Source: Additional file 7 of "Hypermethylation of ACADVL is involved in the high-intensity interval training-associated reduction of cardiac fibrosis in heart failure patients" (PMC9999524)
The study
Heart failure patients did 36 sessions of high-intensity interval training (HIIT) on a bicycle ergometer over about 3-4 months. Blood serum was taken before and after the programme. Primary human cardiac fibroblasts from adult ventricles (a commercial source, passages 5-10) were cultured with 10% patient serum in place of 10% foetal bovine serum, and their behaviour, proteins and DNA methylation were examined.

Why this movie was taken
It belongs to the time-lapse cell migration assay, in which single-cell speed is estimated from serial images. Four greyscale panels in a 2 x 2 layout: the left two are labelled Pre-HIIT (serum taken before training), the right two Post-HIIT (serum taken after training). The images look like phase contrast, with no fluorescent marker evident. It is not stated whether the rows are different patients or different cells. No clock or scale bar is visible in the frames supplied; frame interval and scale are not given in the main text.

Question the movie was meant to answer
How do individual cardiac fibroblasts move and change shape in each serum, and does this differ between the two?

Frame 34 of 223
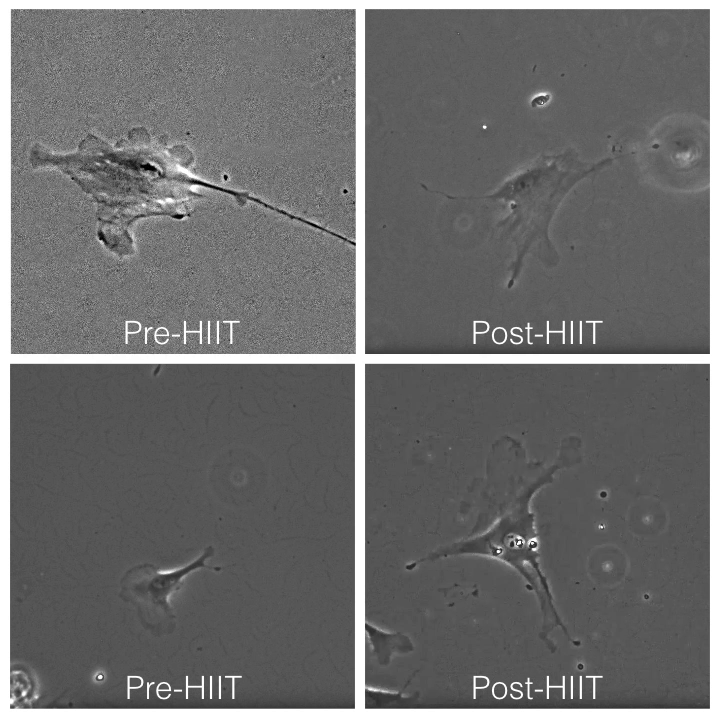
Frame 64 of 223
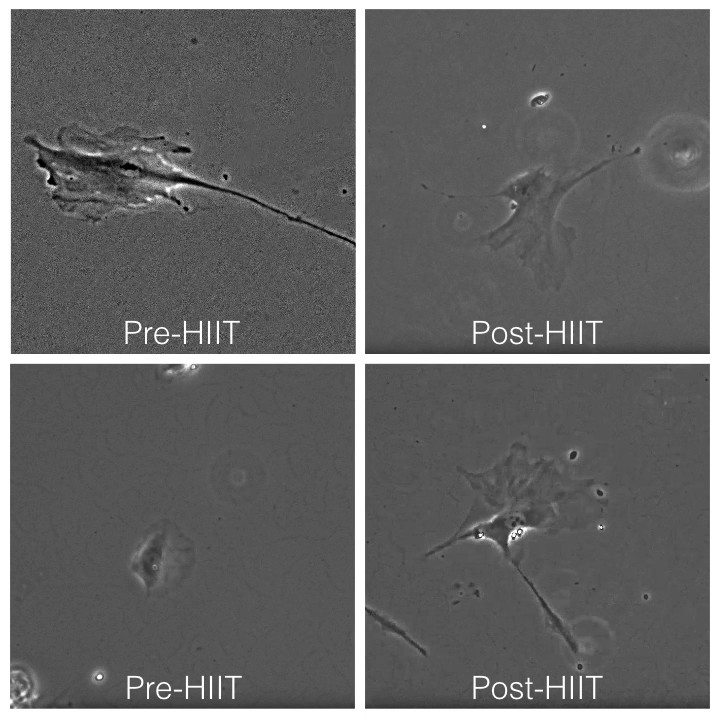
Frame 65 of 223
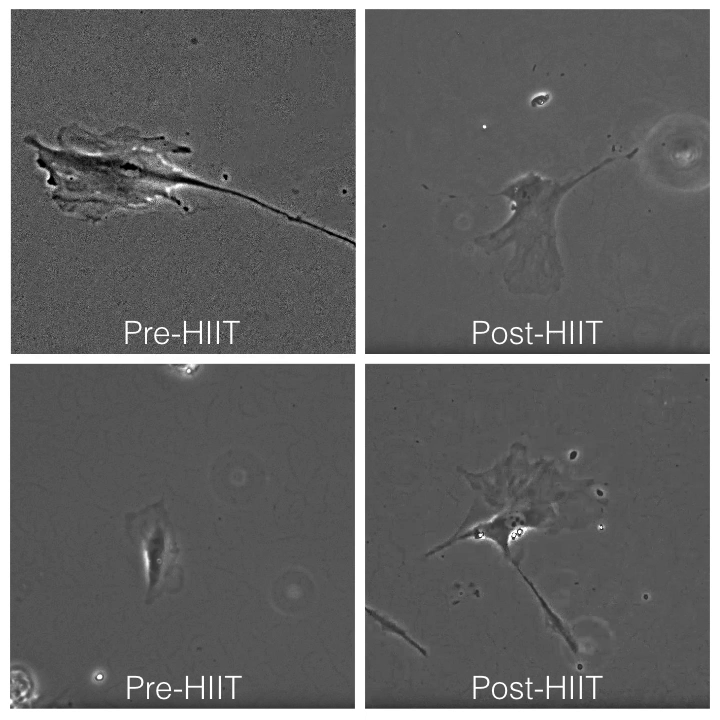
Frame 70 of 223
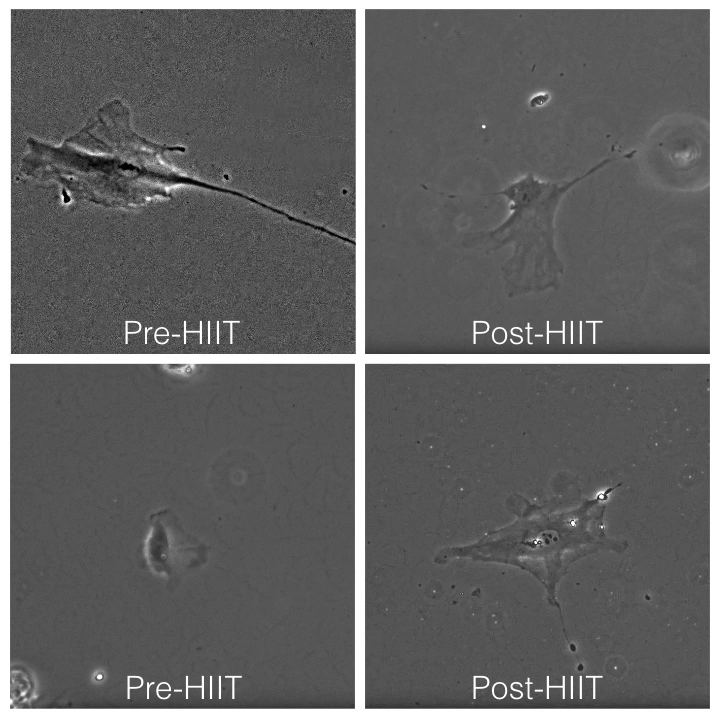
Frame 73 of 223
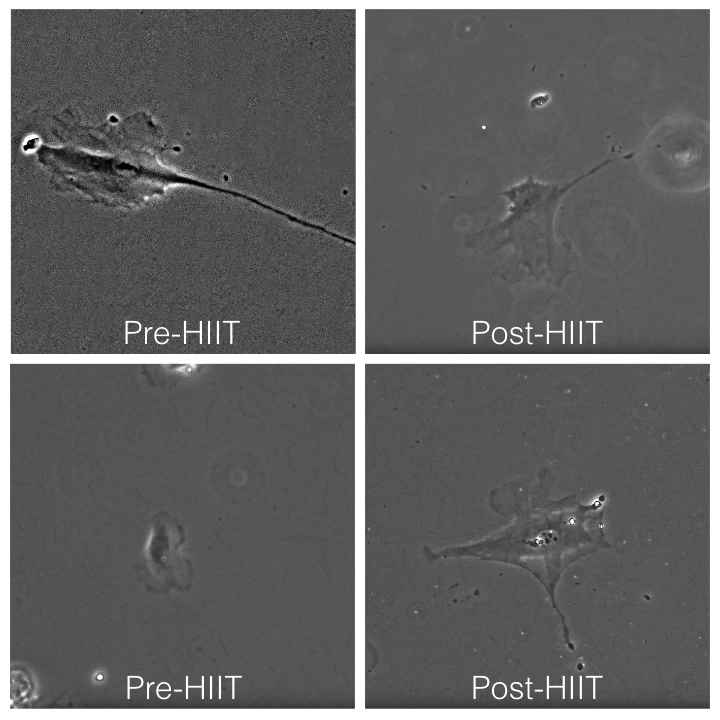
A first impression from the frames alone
Dark bodies left by collapsing arms creep back toward the cell in shrinking steps instead of staying put or floating off. Seen: when the second upper arm collapses (about frame 45, replayed at 181), its dark tip becomes a compact body. Over the next images (184, 51, 121, 58, 64) it shifts a little closer to the nucleus each time, and the steps look progressively smaller. The bead from the first upper arm also shifts inward (frames 20, 26, 32) and is then lost where lamella respreads (34). The side-arm bead moves slightly and vanishes (34-45, gone by 51). Free debris should drift randomly and stuck debris should not move. Inference: the bodies remain tethered by retraction fibres too thin to see and are reeled in as tension relaxes, and some may be recovered by the cell. This argues against simple debris and against immediate shedding.

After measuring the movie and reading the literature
Beads from retracting fibroblast arms creep back cellward
In one cultured heart fibroblast, four of five dark beads formed at the ends of its arms moved back toward the cell, one of them on a thread that can be seen, while the fifth hardly moved until a new arm reached it.

A crawling fibroblast puts out arms, and some collapse. The first reader saw that dark bodies at the ends of collapsing arms in one post-HIIT cell creep back toward it in shrinking steps, and proposed threads too thin to see. The panel has only 16 distinct images; the rest is replay.

What speaks against the general claim comes first. One of the five beads with a seen arm origin does not creep: over ten images it drifts 2 pixels away, and turns inward only when a new arm reaches it. Shrinking steps hold for one of three long tracks, and weakly once the rounding of the tip is set aside (p 0.01-0.08); the first bead speeds up. A thread is clearly present on one of three upper-arm beads; the test is negative for the first and mixed for the third.

What stands is that four of five beads move inward. Three long tracks cover 11, 12 and 15 pixels toward the nucleus, while fixed marks stay within 1 pixel net; the fourth has a single free step. Stage drift is excluded. Recoil of the soft gel is unlikely for the first bead, whose neighbouring speck is still, but for the other two there is no speck close enough to test it.

The best reading is ordinary arm retraction. The second bead hangs on an obvious thread in three consecutive images before the cell covers its place; the third starts with a neck that becomes a stub; the first and the left-arm bead end beneath the cell. A pre-HIIT cell also shows beads on a visible thread that then disappear from their place, so nothing ties this to training. Where the thread is visible, the bead was never left behind. For the first and third beads a link is inference: cutting it or labelling the membrane would be the test, and neither can be done here. The pulling force, and any role of relaxing tension, is untested.

The source paper measures nuclear speed; the text, supplements and figures checked show no beads. In the nearest paper opened, retraction-fibre tips slip inward or stay according to adhesion; swellings also travel along such fibres and may shrink back. This is a small case of a known kind, from one cell with a partial parallel in another. Its use is as a caution: a bead that looks shed may still be attached.

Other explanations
1) Stage drift or video artefact: under 1%. Fixed marks move at most 1.0 px per step and under 1 px net, beads 11-15 px net.

2) Recoil of the soft gel (polyacrylamide): about 5% as the main cause. For: R moves 1.9 px out, then 2.6 px in near an arm. Against: B1 moves 11 px while the adjacent speck moves under 0.5. Limit: no usable substrate speck lies within about 50 px of B2 or B3 (those detected near B2 and most near late B3 are inside the cell; one speck about 70 px from B3 moved 0.7 px), so for these two it is judged from size only.

3) Fully detached bead moved by flow or chance: about 20% for B1 and B3, under 2% for B2. For: no thread detected on B1; B3 weak. Against: all moving beads go inward, while other specks stay put.

4) Lamella surface carrying a bead: about 5-10% for B3 late (lamella near at 58-64). Against: it already moves at 48-53 when it lies outside the visible lamella.

5) Migrasome or retractosome: about 3%. These are whole arm tips; no scale is given, so size cannot decide.

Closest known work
Nearest opened: PMC10165398. HeLa cells losing adhesion leave retraction fibres whose tips slip inward, while in mitotic rounding the tips stay. Same: tips slip or stay. Differs: no beads on a crawling fibroblast's collapsing arms. What is left as new is only this setting: large arm-tip beads of a cardiac fibroblast drawn in over tens of minutes.

PMC9950420 (opened): puncta and swellings move along retraction fibres; some migrasomes form and shrink back. Differs: small tetraspanin-marked swellings.

PMC11473597 (opened): migrasomes stay attached for hours, then are left; retractosomes 50-250 nm. Differs: release rather than recovery.

PMC7617726 (opened): pre-migrasomes shrink back into fibres. It cites Chen 1981 on fibroblast trailing-edge retraction, which I could not open; a lead only.

PMC10881163 (abstract only): irregular, abrupt trailing-edge retraction in fibroblasts.

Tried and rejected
Replays as repeats: rejected, same 16 images. One slowing law for all beads: rejected. First thread test (darkest of all directions) was insensitive and for B1 picked up a speck; repeated with the cellward sector only, which is the version reported. Dense substrate displacement near B2 and B3: not possible, too few specks outside the cell. Bead by the upper-left cell's tail: stays put, but its origin is not seen, so not counted as shed. Serum comparison: not possible, two cells per serum.

